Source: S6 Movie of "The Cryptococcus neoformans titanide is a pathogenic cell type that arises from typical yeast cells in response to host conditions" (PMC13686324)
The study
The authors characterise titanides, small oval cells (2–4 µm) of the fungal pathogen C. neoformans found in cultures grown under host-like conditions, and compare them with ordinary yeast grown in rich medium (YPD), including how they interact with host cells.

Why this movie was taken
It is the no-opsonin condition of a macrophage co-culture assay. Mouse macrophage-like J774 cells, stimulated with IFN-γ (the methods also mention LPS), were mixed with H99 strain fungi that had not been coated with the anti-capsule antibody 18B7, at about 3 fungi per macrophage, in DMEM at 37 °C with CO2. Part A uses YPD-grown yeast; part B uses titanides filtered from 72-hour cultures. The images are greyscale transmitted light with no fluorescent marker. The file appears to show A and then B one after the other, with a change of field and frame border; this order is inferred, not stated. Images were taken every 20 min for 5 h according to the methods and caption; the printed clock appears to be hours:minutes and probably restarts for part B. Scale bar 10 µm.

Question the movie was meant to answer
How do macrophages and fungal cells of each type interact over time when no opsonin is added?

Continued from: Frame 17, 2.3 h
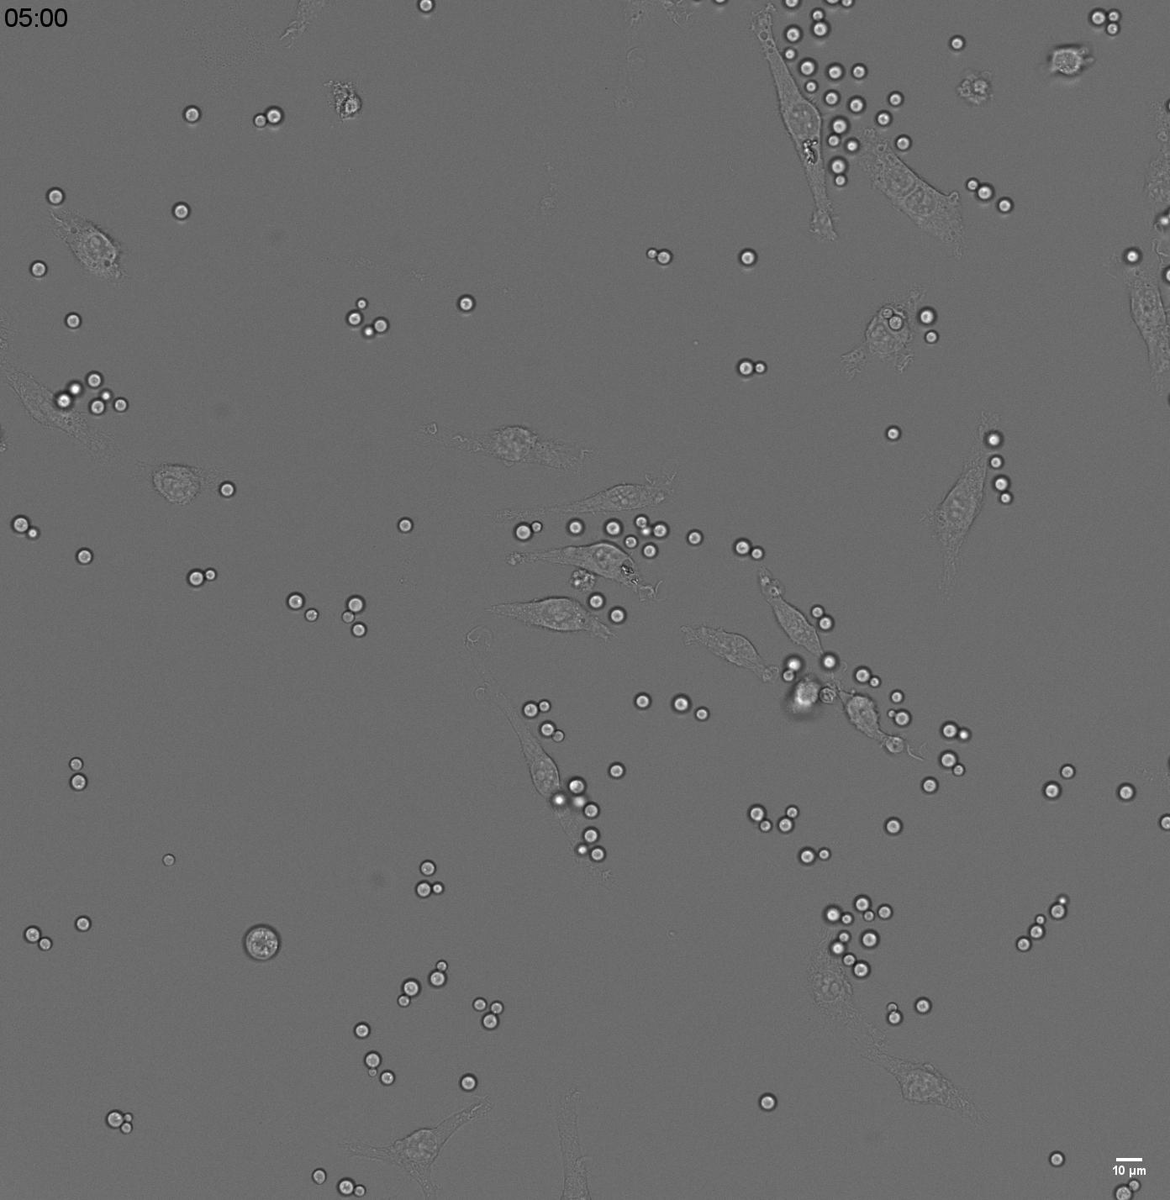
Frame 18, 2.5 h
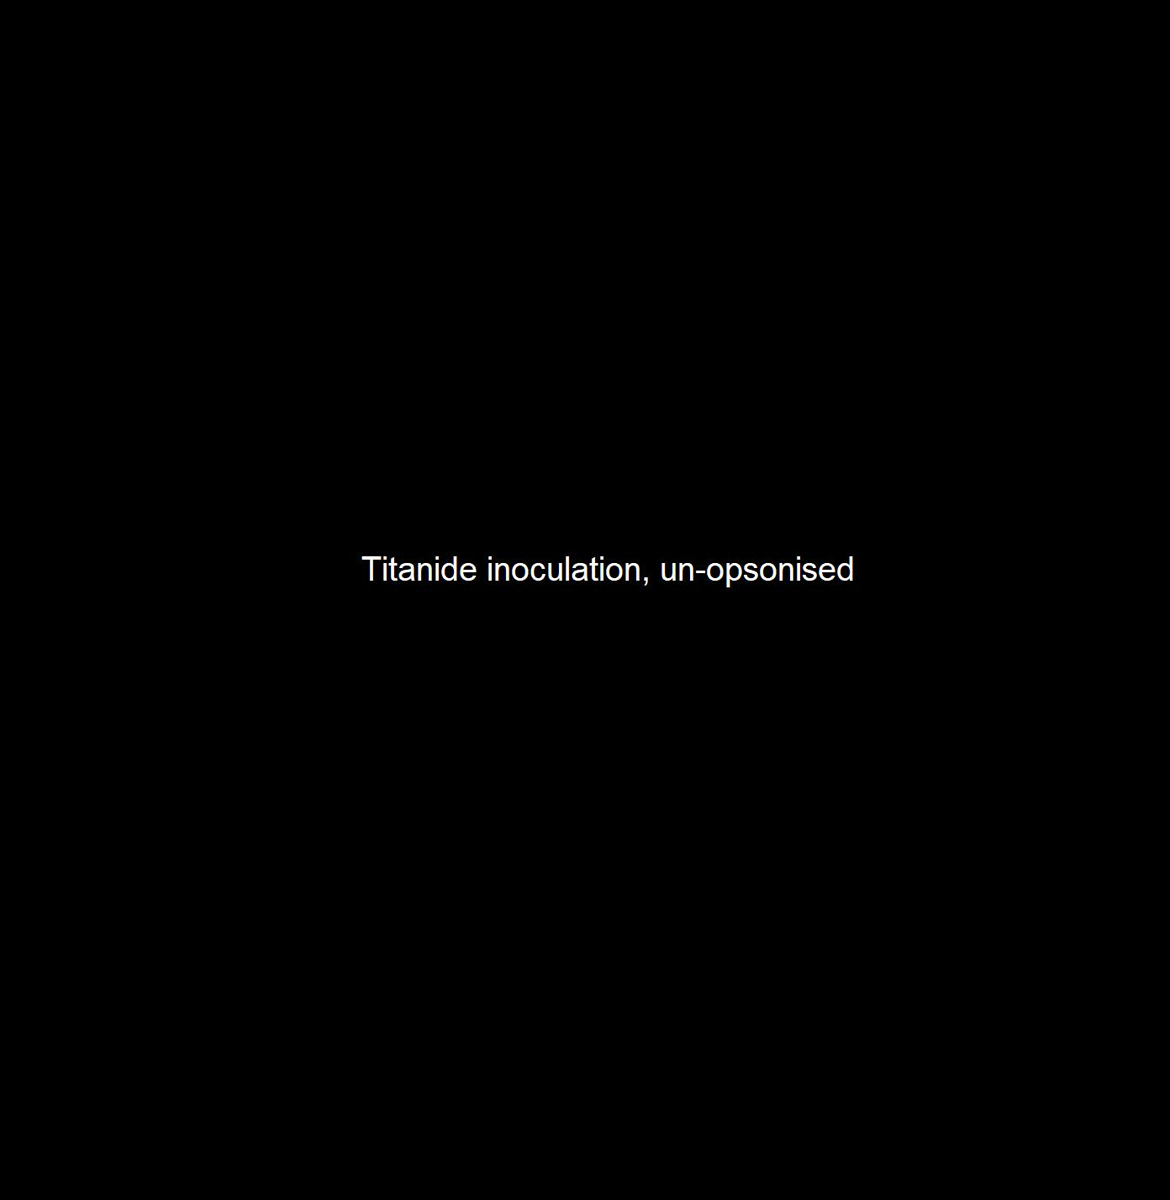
No cells are visible here: a title card, "Titanide inoculation, un-opsonised", ends the yeast co-culture and introduces a separate one. With the opening card it fixes the order, YPD-grown yeast first and titanides second. The fate of the yeast inside the spread macrophage, the binucleate cell and the round macrophage at lower left stays unknown, and nothing about them can carry over.

The next macrophages again meet fungi without antibody, so Fc receptors still lack their usual handle. What changes is the fungal cell: smaller, oval, and grown under host-like conditions. If its capsule or wall exposes different sugars, macrophages might bind it more or less readily; a smaller particle also needs less membrane to enclose. Both are guesses. The yeast run sets the standard for testing them: an enclosed fungus stays with a macrophage as it moves and reshapes and loses contrast against free fungi, whereas crowding alone usually proved temporary.

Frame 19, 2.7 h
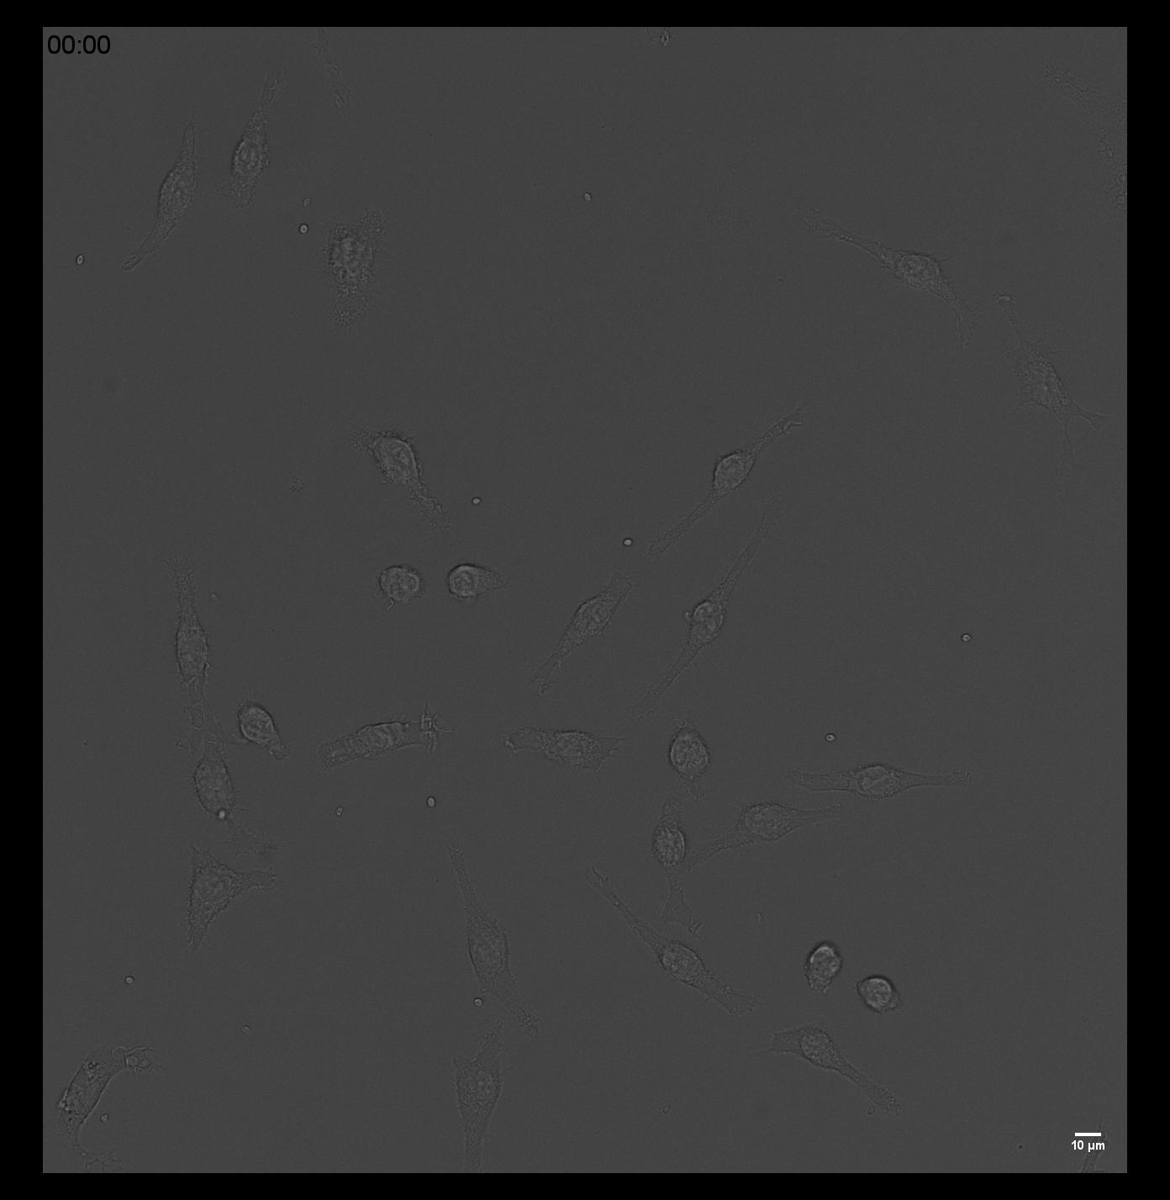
The second co-culture starts with macrophages and titanides still mostly apart. The clock has restarted at 00:00 in a new field, where most macrophages are adherent spindles with long, fine-tipped processes. Two pairs of compact, rounded cells could be recent daughters settling back onto the dish, but poor attachment would look the same.

The fungi are round to slightly oval and about 3 µm across by the scale bar, within the titanide range and clearly smaller than the earlier yeast. Fewer are in focus than there are macrophages, despite the planned ratio of about three to one. Many are probably still suspended, since smaller particles sink more slowly, though uneven seeding is possible.

A few titanides touch macrophages, including one at the lower end of a left-hand cell and one beside a central spindle's cell body. One image cannot separate binding from chance contact. The dark inclusions in the lower-left macrophage were there at the start, so they are poor evidence of uptake.

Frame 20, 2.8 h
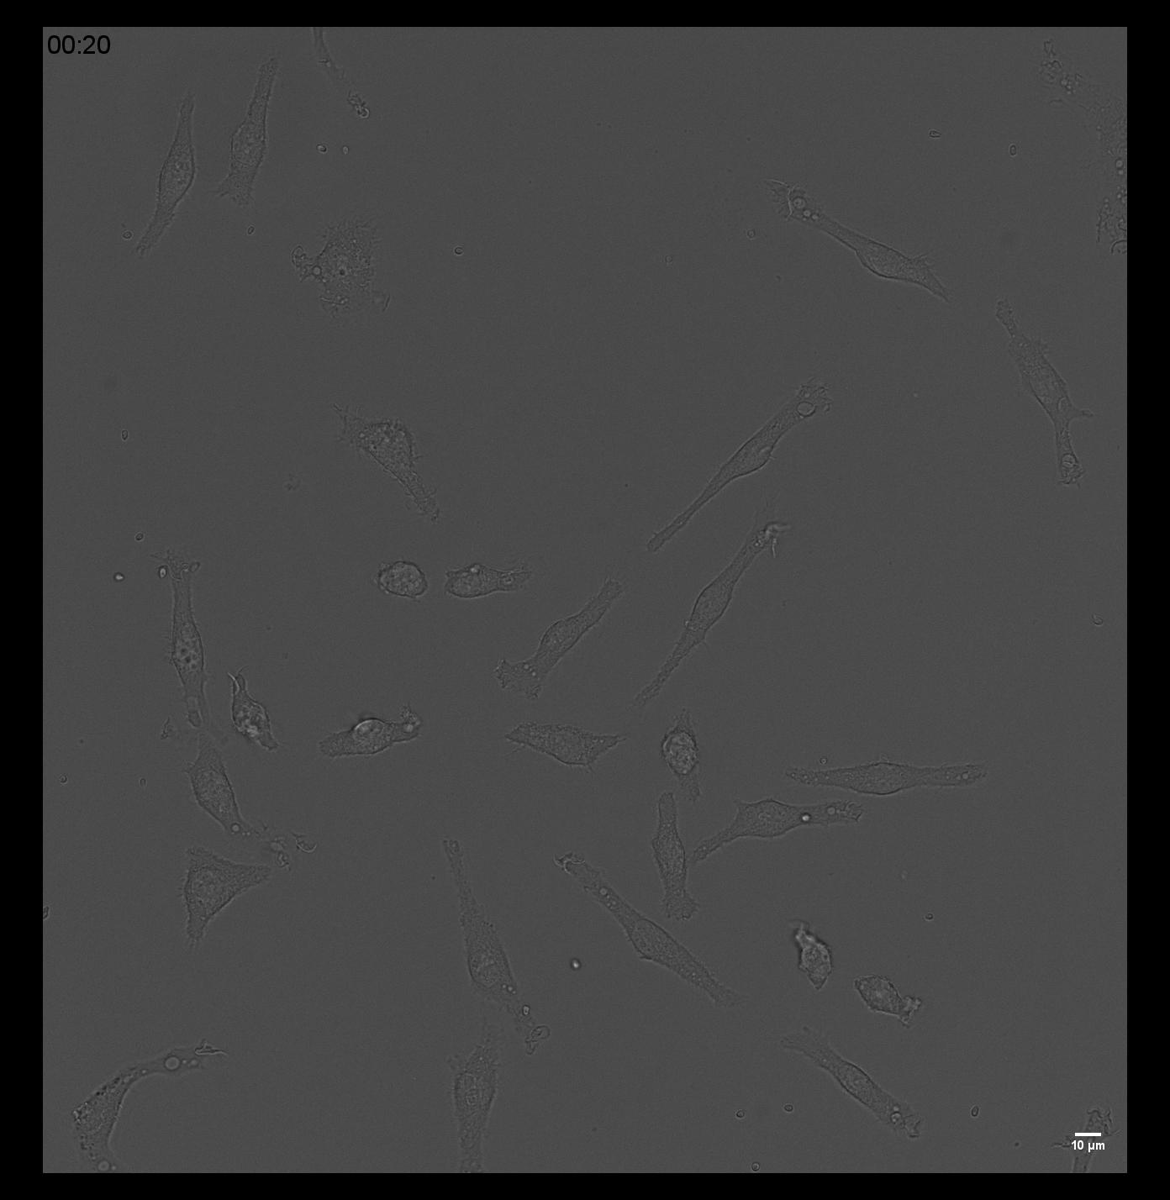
The macrophages have switched on vigorous membrane ruffling, while titanides still make only scattered contact. By 00:20 many spindles carry folded, curled ends, and clear round vacuoles lie just behind several of them, as in the spread upper-left cell and the upper-right spindle. This fits macropinocytosis, in which actin-driven ruffles fold back and trap fluid, probably encouraged by IFN-γ/LPS activation or handling. Sharper focus near the dish exaggerates the change. These vacuoles can be about titanide-sized, so a round profile inside a cell is weak evidence of uptake.

Three of the four compact, rounded cells have lengthened and put out protrusions, so they are viable and spreading; division remains unproven.

Nearly all free titanides have new positions, consistent with drift. Two early contacts may have lasted: a small round profile still lies at the lower end of the same left-hand cell, and another at the flank of the central spindle's cell body, although either could be a vacuole or bleb. One titanide now lies at a ruffled tip at far left, and a bright body overlies a macrophage right of centre. All four are candidates to follow, but none is demonstrably engulfed.

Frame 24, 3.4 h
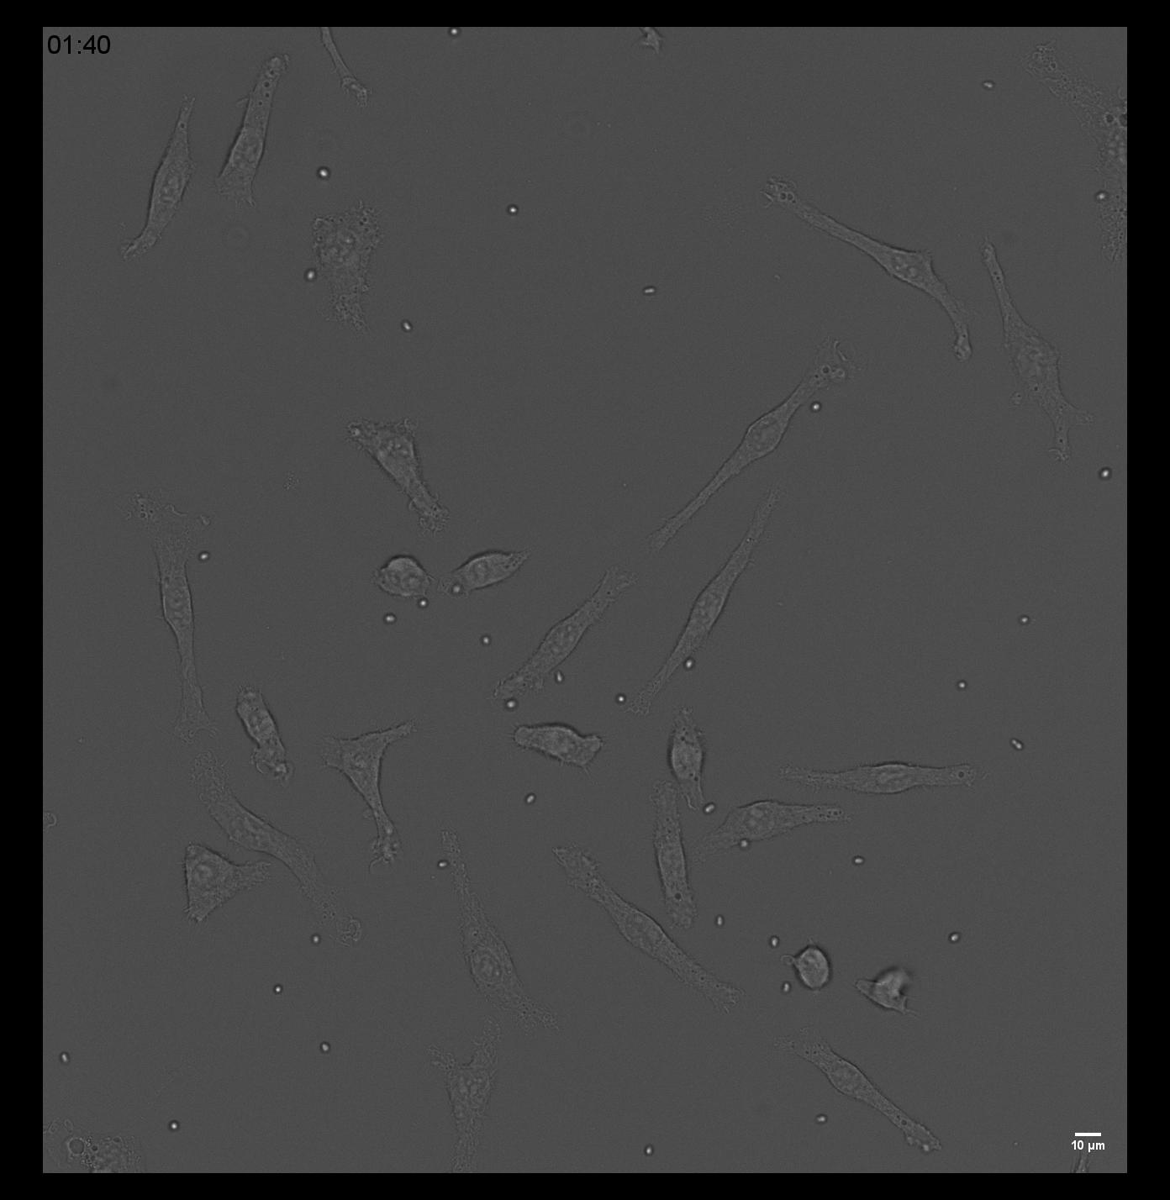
Titanides are reaching the macrophage layer but making only brief contact. More came into focus, probably through settling, though a focal shift after 00:20 also makes them easier to see. They were most numerous near 01:00, with about 33 lying clear of cells, against about 21 at 01:40. In this focus their oval outline shows plainly, about one and a half times longer than wide. Their positions differ in every frame. All the 00:20 candidates fail as evidence of uptake: the profiles on the left-hand cell and central spindle and the bright body over the macrophage right of centre could not be found at 00:40, and the titanide at the far-left tip did not stay. Another overlay, on the long lower-central spindle at 01:00, was gone by 01:20. Titanides now touching central flanks and tips are new arrivals, so neither firm binding nor engulfment is evident.

The macrophages remain motile. One left of centre drew into a raised body with a long tail at 00:40, then spread into a three-armed cell, probably by retracting and rebuilding adhesions. Prominent ruffles and vacuoles are now less obvious, partly because of focus. In the lower-right pair, spreading did not last: one cell rounded by 00:40 and stayed compact through 01:40, so mitosis, poor adhesion and injury all remain possible.

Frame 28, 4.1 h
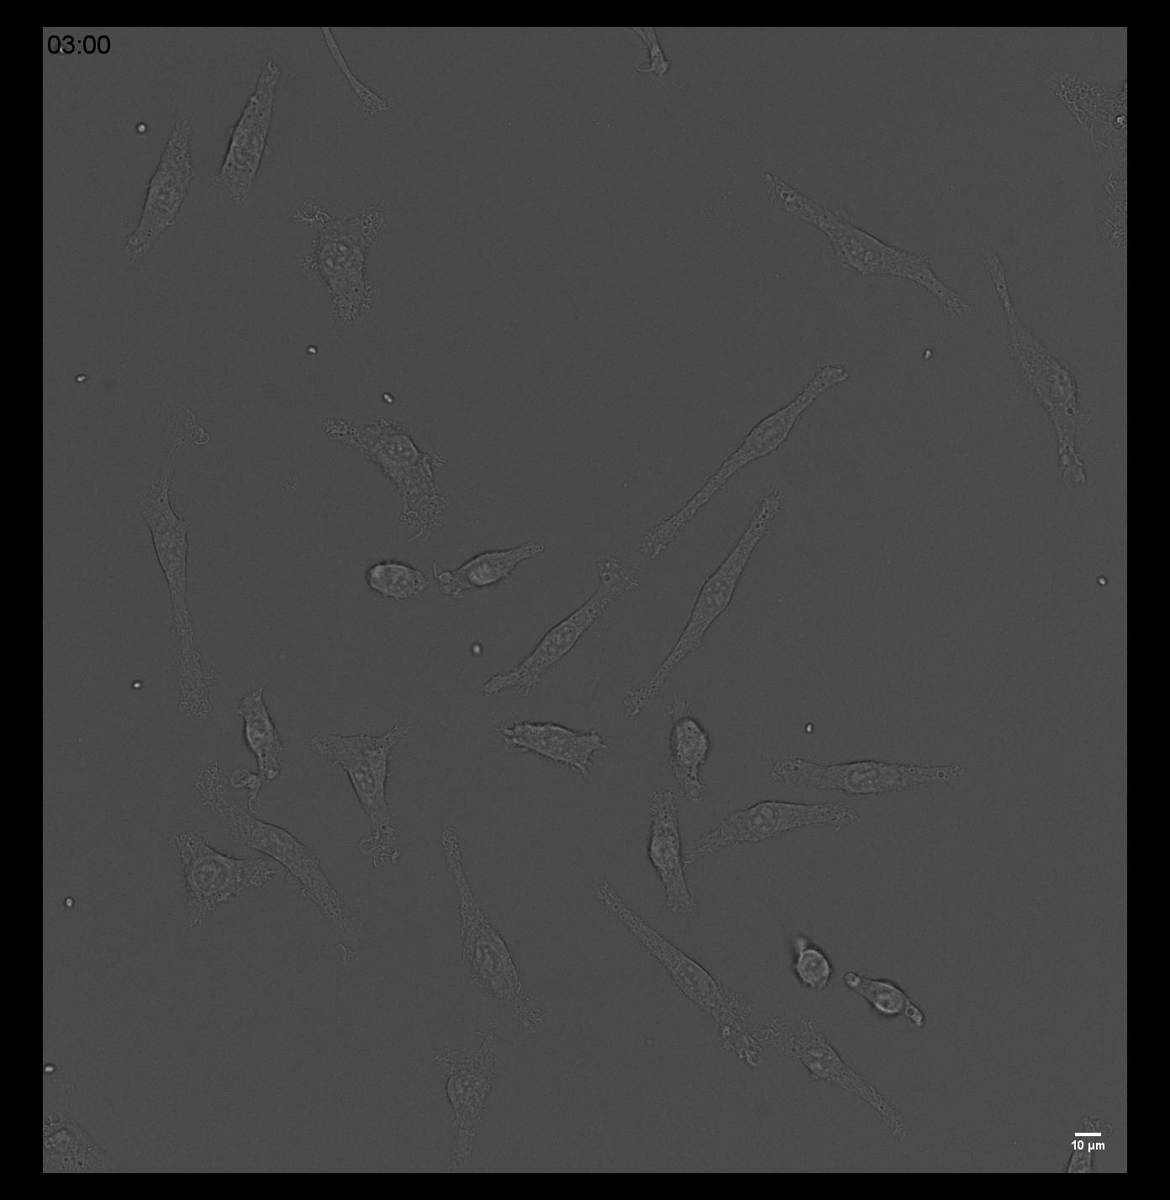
The free titanides have thinned out without clear engulfment. Those lying clear of cells held near 20 until 02:00, halved by 02:20, and numbered about ten at 03:00, almost all away from macrophages. The macrophages show no matching gain in persistent, titanide-like inclusions, so drift out of the field or focal plane is likelier than uptake, though hidden ingestion is possible. A focus change at 02:40 blurs that count, but the fall came before it. Two titanides beside an oval central macrophage at 02:00 were gone by 02:20, and one over the three-armed cell at 02:40 did not stay.

The macrophages still crawl: the long lower-central spindle advanced about 20 µm behind a ruffled tip while its rear retracted, presumably coupling actin protrusion to myosin-driven release of adhesions.

The rounded lower-right macrophage has stayed compact for over two hours without dividing, making normal mitosis less likely than poor adhesion, arrest or injury. Its neighbour lengthened, with round swellings at both ends by 03:00; these could be blebs, vacuoles or fungi.

